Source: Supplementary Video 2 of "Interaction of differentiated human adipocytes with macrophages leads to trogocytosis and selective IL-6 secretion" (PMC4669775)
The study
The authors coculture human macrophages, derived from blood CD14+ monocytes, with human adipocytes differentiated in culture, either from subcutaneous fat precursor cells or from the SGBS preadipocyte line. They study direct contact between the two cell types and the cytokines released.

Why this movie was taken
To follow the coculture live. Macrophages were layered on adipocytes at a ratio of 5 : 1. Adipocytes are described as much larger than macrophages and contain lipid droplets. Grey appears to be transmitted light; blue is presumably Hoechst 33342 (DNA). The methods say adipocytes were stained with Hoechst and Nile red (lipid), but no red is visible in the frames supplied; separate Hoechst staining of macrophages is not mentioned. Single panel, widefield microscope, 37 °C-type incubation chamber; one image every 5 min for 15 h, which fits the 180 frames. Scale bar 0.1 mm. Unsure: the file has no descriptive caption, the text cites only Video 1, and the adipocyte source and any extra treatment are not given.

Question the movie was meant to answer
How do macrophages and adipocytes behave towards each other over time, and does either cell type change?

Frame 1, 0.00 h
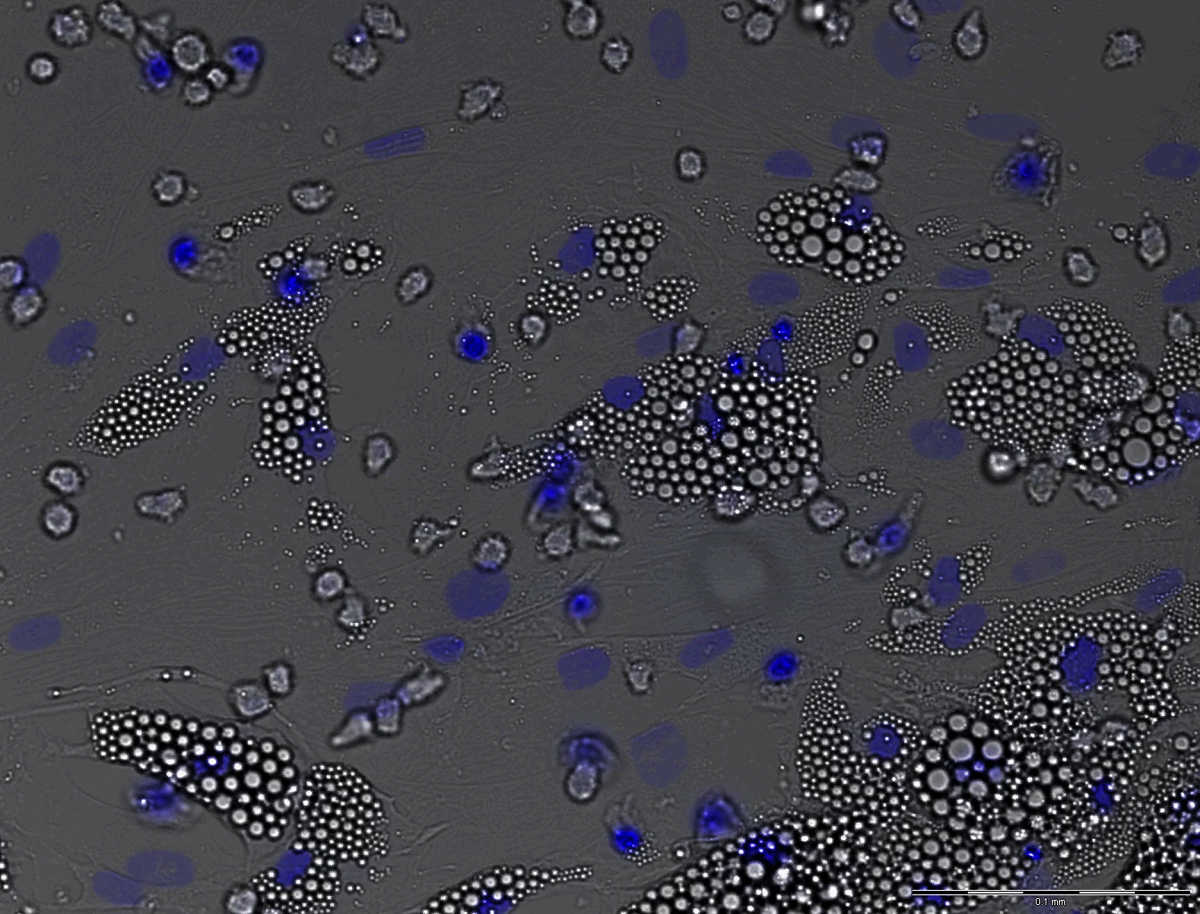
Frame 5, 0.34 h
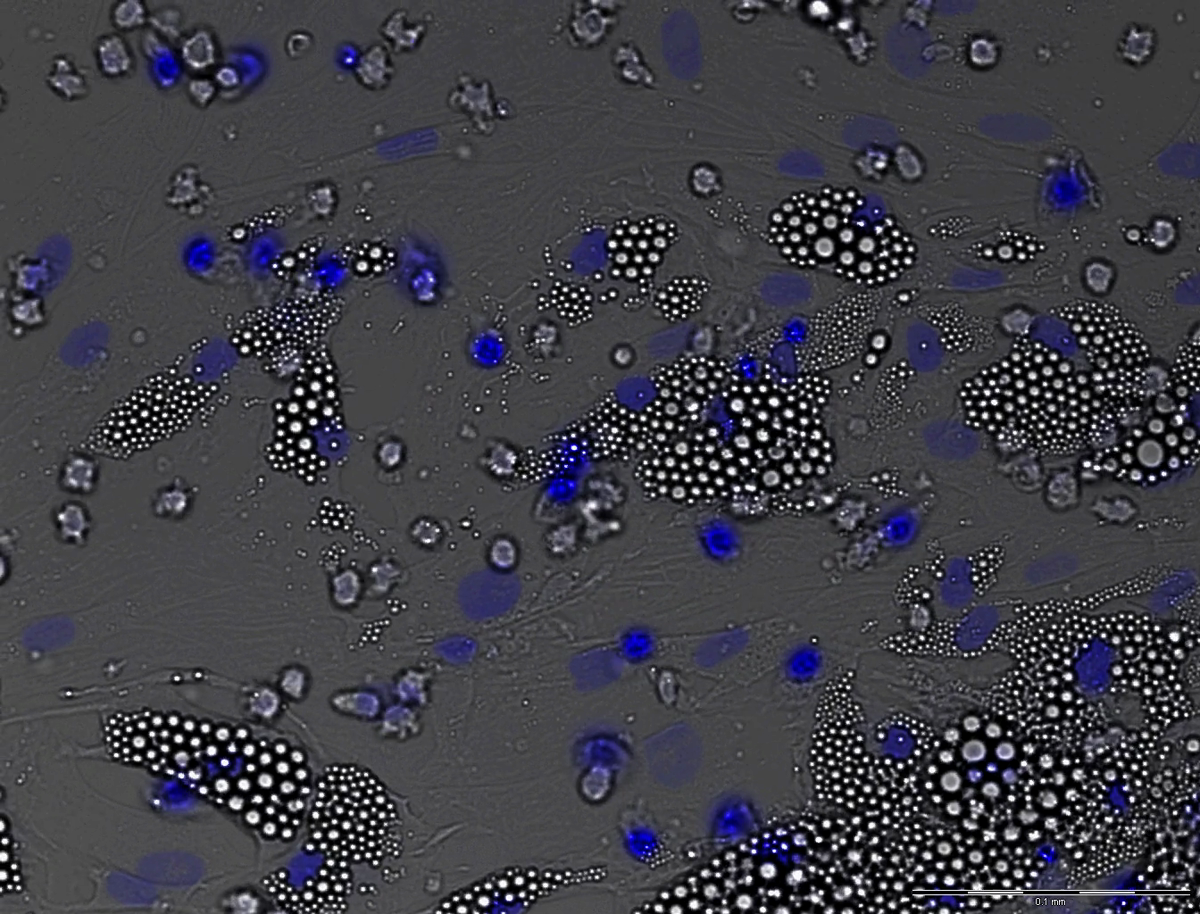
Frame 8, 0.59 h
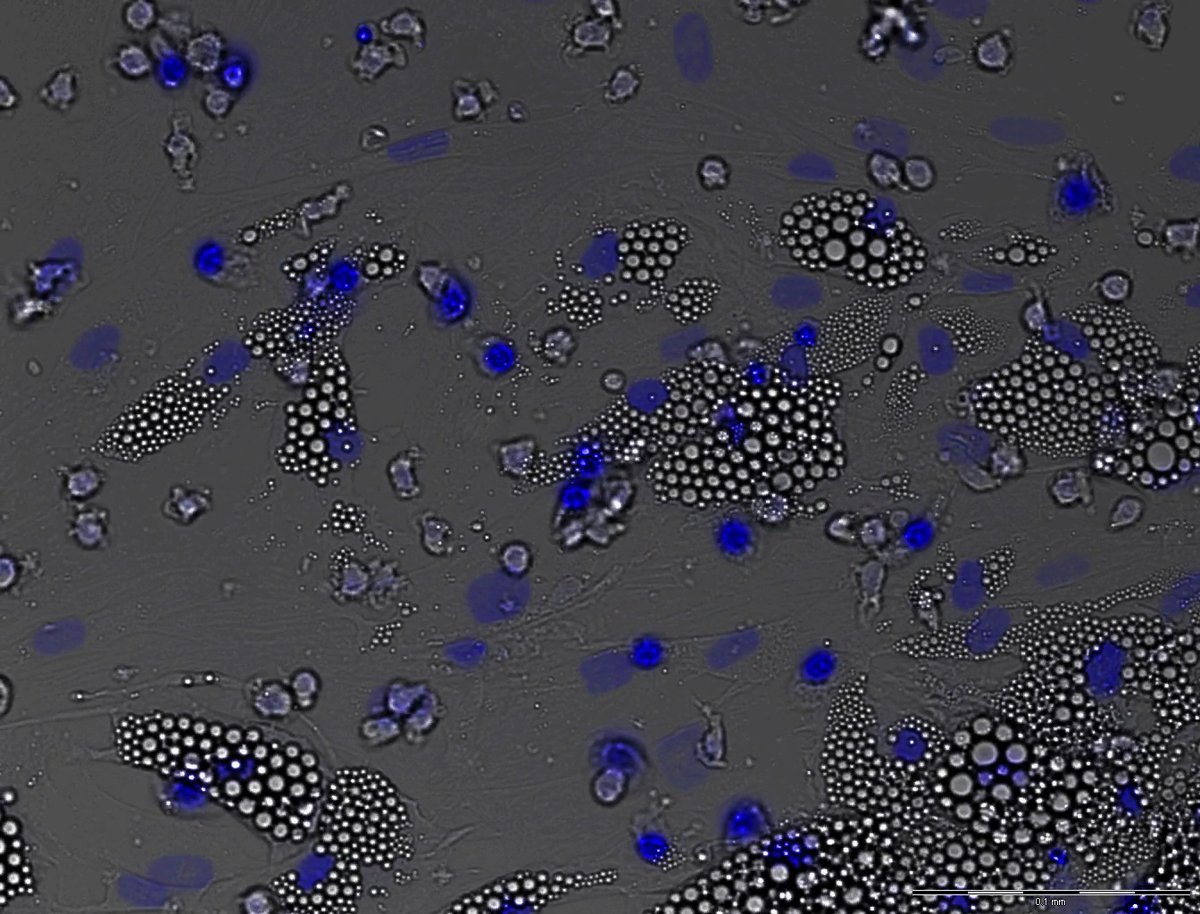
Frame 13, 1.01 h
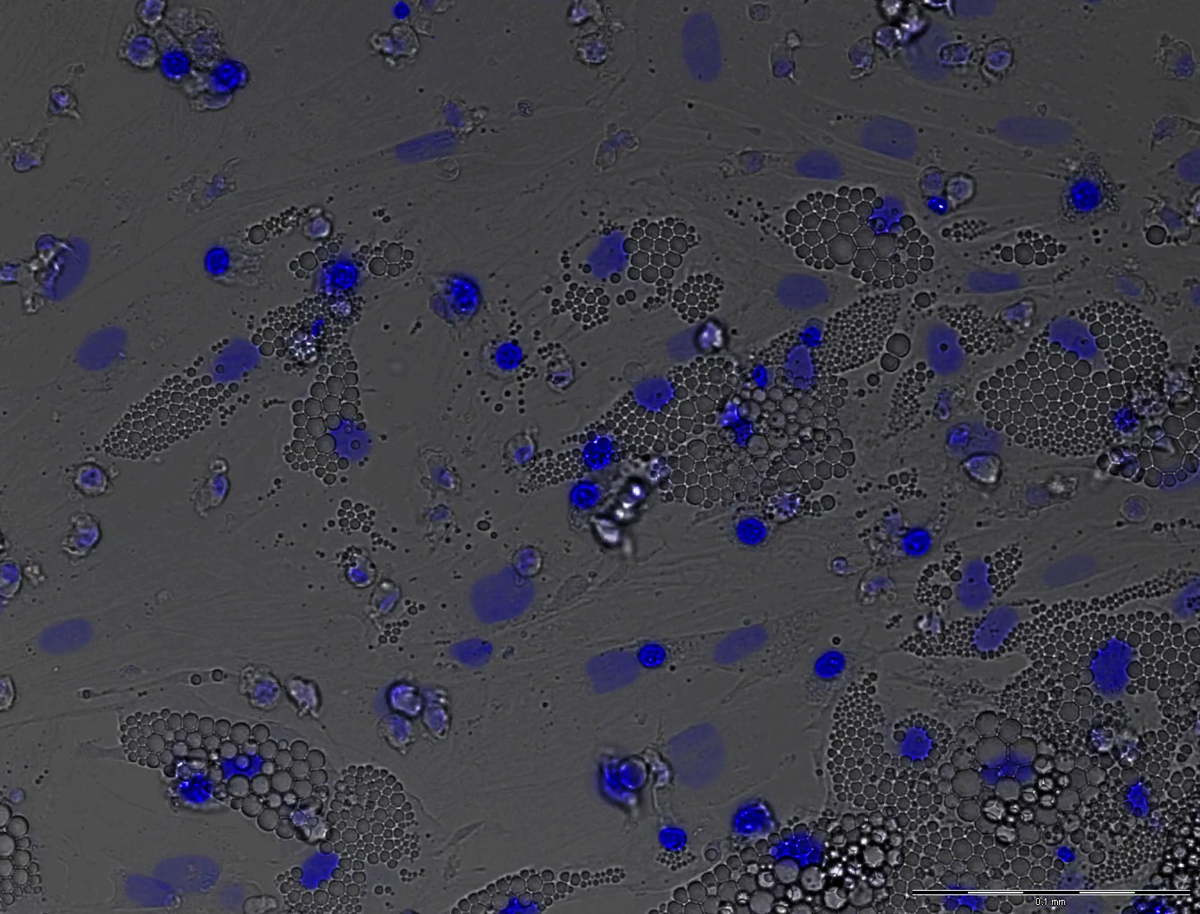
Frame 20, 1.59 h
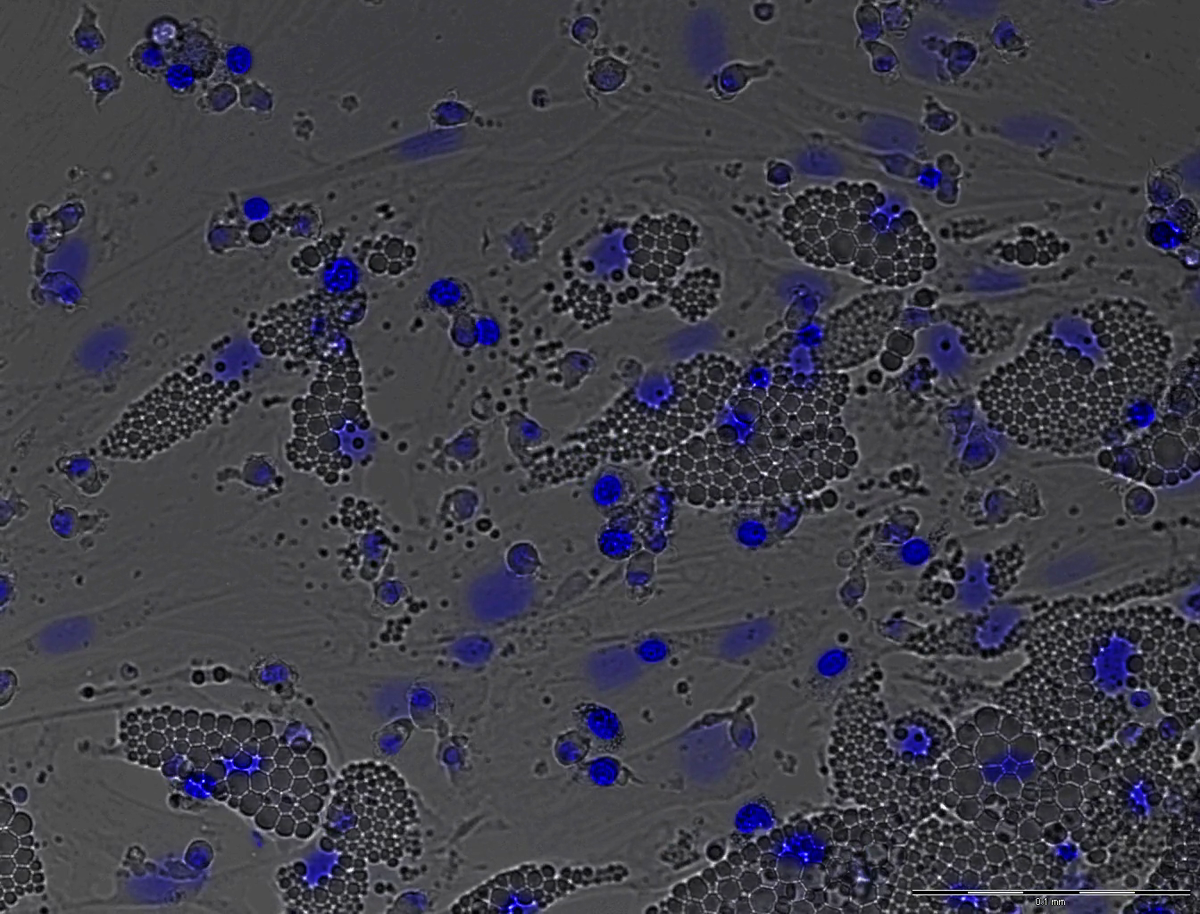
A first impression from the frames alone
One macrophage may stay with the same adipocyte arm for the whole recording, an exception to brief sampling. Seen: a macrophage lies at the tapered tip from the first frame, rounds up and spreads near it, moves onto the lipid arm around 7.2 h, and a macrophage then stays on that arm, shifting only short distances, until 15 h. Other macrophages board and leave the same adipocyte in the meantime. Inference: there may be a minority long-residence mode (strong adhesion or retention by a local cue) beside short visits. Identity before 7 h depends on linking a cell across 5-min steps among neighbours.

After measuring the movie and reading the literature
One macrophage stayed near one fat cell
One macrophage can be followed for 15 hours beside and then on the same arm of a fat cell, but at least one other macrophage kept to that same fat cell throughout and another stayed as local off the fat, so it is not a clear exception or proof of special attachment.

Macrophages in this coculture crawl over and between large fat cells. The first reader thought one macrophage kept to the tapered arm of the central fat cell for all 15 hours, unlike the others, which visit briefly. No test of adhesion or of a local signal can be run on this movie, so the cause is untested.

The tracking holds up for this one cell. I viewed every frame and followed its nucleus through 180 of 180. It moves a median of 1.6 um per frame, and neighbours come close in only six frames, without an exchange being seen. Its contact is less certain. Until about 7 hours it lies mostly beside the tip, its nucleus up to 6 um from the lipid, and its body may let go briefly. It boards the arm at frames 85-86 and stays to the end, within 35 um of its start overall.

It is not an exception. A second macrophage sits at the lower rim of the same fat cell from start to end. Another is never over lipid in 180 frames and stays within 22 um of its start, although it is motionless and perhaps dying after frame 131. All four other full-length cells that I checked by eye stayed within 37 um. They were picked for having long tracks, so they show that local stays occur, not how often. Movement also falls across the field, from 2.4 to 0.7 um per frame.

Is there a separate long-stay group? Here the evidence is mixed. Lipid contacts fit two rates better than one (AIC gain 13.9, 139 bouts), and the effect is strongest in contacts that begin early, so late slowing alone does not explain it. But stays off lipid are also spread (gain 8.8, 250 bouts), several long contacts lie in heaps or lipid scraps, and macrophages on lipid do not leave a 15 um circle significantly more slowly (P 0.06-0.15; weaker at a stricter cut). A spread in stay time is seen; a retention mode tied to the fat cell is neither shown nor excluded.

Video 1 cannot test it because lipid colour is saturated and cells are crowded. The source paper describes macrophages biting adipocytes; no durations appear in the passages read or in its six figures. The nearest opened work shows prolonged association with killed fat cells in mouse explants. What is left as new is a single well-tracked human case: real, ordinary and of low interest. Sparse labelling, comparing fat-free and fat-laden areas from one start time, would settle the rest.

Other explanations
(a) A real minority long-residence mode on adipocytes (strong adhesion or local cue), ~20%. For: the two-component lipid fit (71% with 2.1 h mean life, the rest without a measurable end) and a tendency to leave a 15 um circle more slowly on lipid (log-rank z -1.5 to -1.9, permutation P 0.06-0.15, step >=1 um). Against: that tendency is not significant and at step >=1.5 um P is 0.22-0.96 (n on 13-17); off-lipid stays are also spread; track breaks cut bouts; long bouts include heaps and lipid scraps (tracks 289, 34, 93, 296). On-versus-off difference in spread was not itself tested. 
(b) Undetected exchange of macrophages at the tip, ~5%. Against: full-rate viewing and two trackers. For: no individual label and a 5 min step. 
(c) Dying or light-damaged cell, ~5%. For: movement falls throughout the field; a neighbour turns round and swollen after about frame 169. Against: the target still changes shape and shifts until about frame 163. This does weaken control track 99, which is flat and motionless from about frame 131; before that it moved actively and stayed off lipid for about 11 h.

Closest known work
PMC8179930 (opened, passages), nearest: live imaging of macrophages around killed adipocytes in mouse fat explants; crowns form in about 24-48 h and no lipid uptake is seen >100 h after first contact. Same: long macrophage-adipocyte association. Differs: dead adipocytes, mouse tissue, and the passages read give no single-macrophage residence times. Left as new: one tracked human macrophage on a cultured adipocyte for 15 h. 
PMC4878183 (opened, passages): macrophages form acidic digestive compartments on apoptotic adipocytes that dissolve and reform within minutes. Same: local contact-based processing. Differs: apoptotic cells, no 15 h tracking. 
PMC3022012 (not opened, search summary only): live macrophage trogocytosis of B cells. 
PMC4669775 (source, opened): same movie, no residence analysis found.

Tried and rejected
Exchange at the tip: looked for at full rate, not found. Uniqueness: rejected by track 110 (same adipocyte) and, off lipid, track 99. On-versus-off leaving: the first test (step >=0.5 um) suggested retention but may include jittering adipocyte nuclei; the stricter test was not significant. The first two-exponential fit was degenerate (zero durations) and discarded; redone in checks. In simulations the fit gave no false positive in 30 one-mode runs but detected a 10-30% long mode in only 30-53%, so a negative would mean little. By start time, AIC gain is 13.2 for lipid bouts starting before 7.5 h and 4.9 later: late slowing alone does not explain the lipid spread. The hazard of leaving lipid was 0.23-0.26 per h in the first 7.5 h and 0.11-0.19 later. Track 158 is mislinked at frame 5 and the early parts of tracks 34 and 72 were not checked.

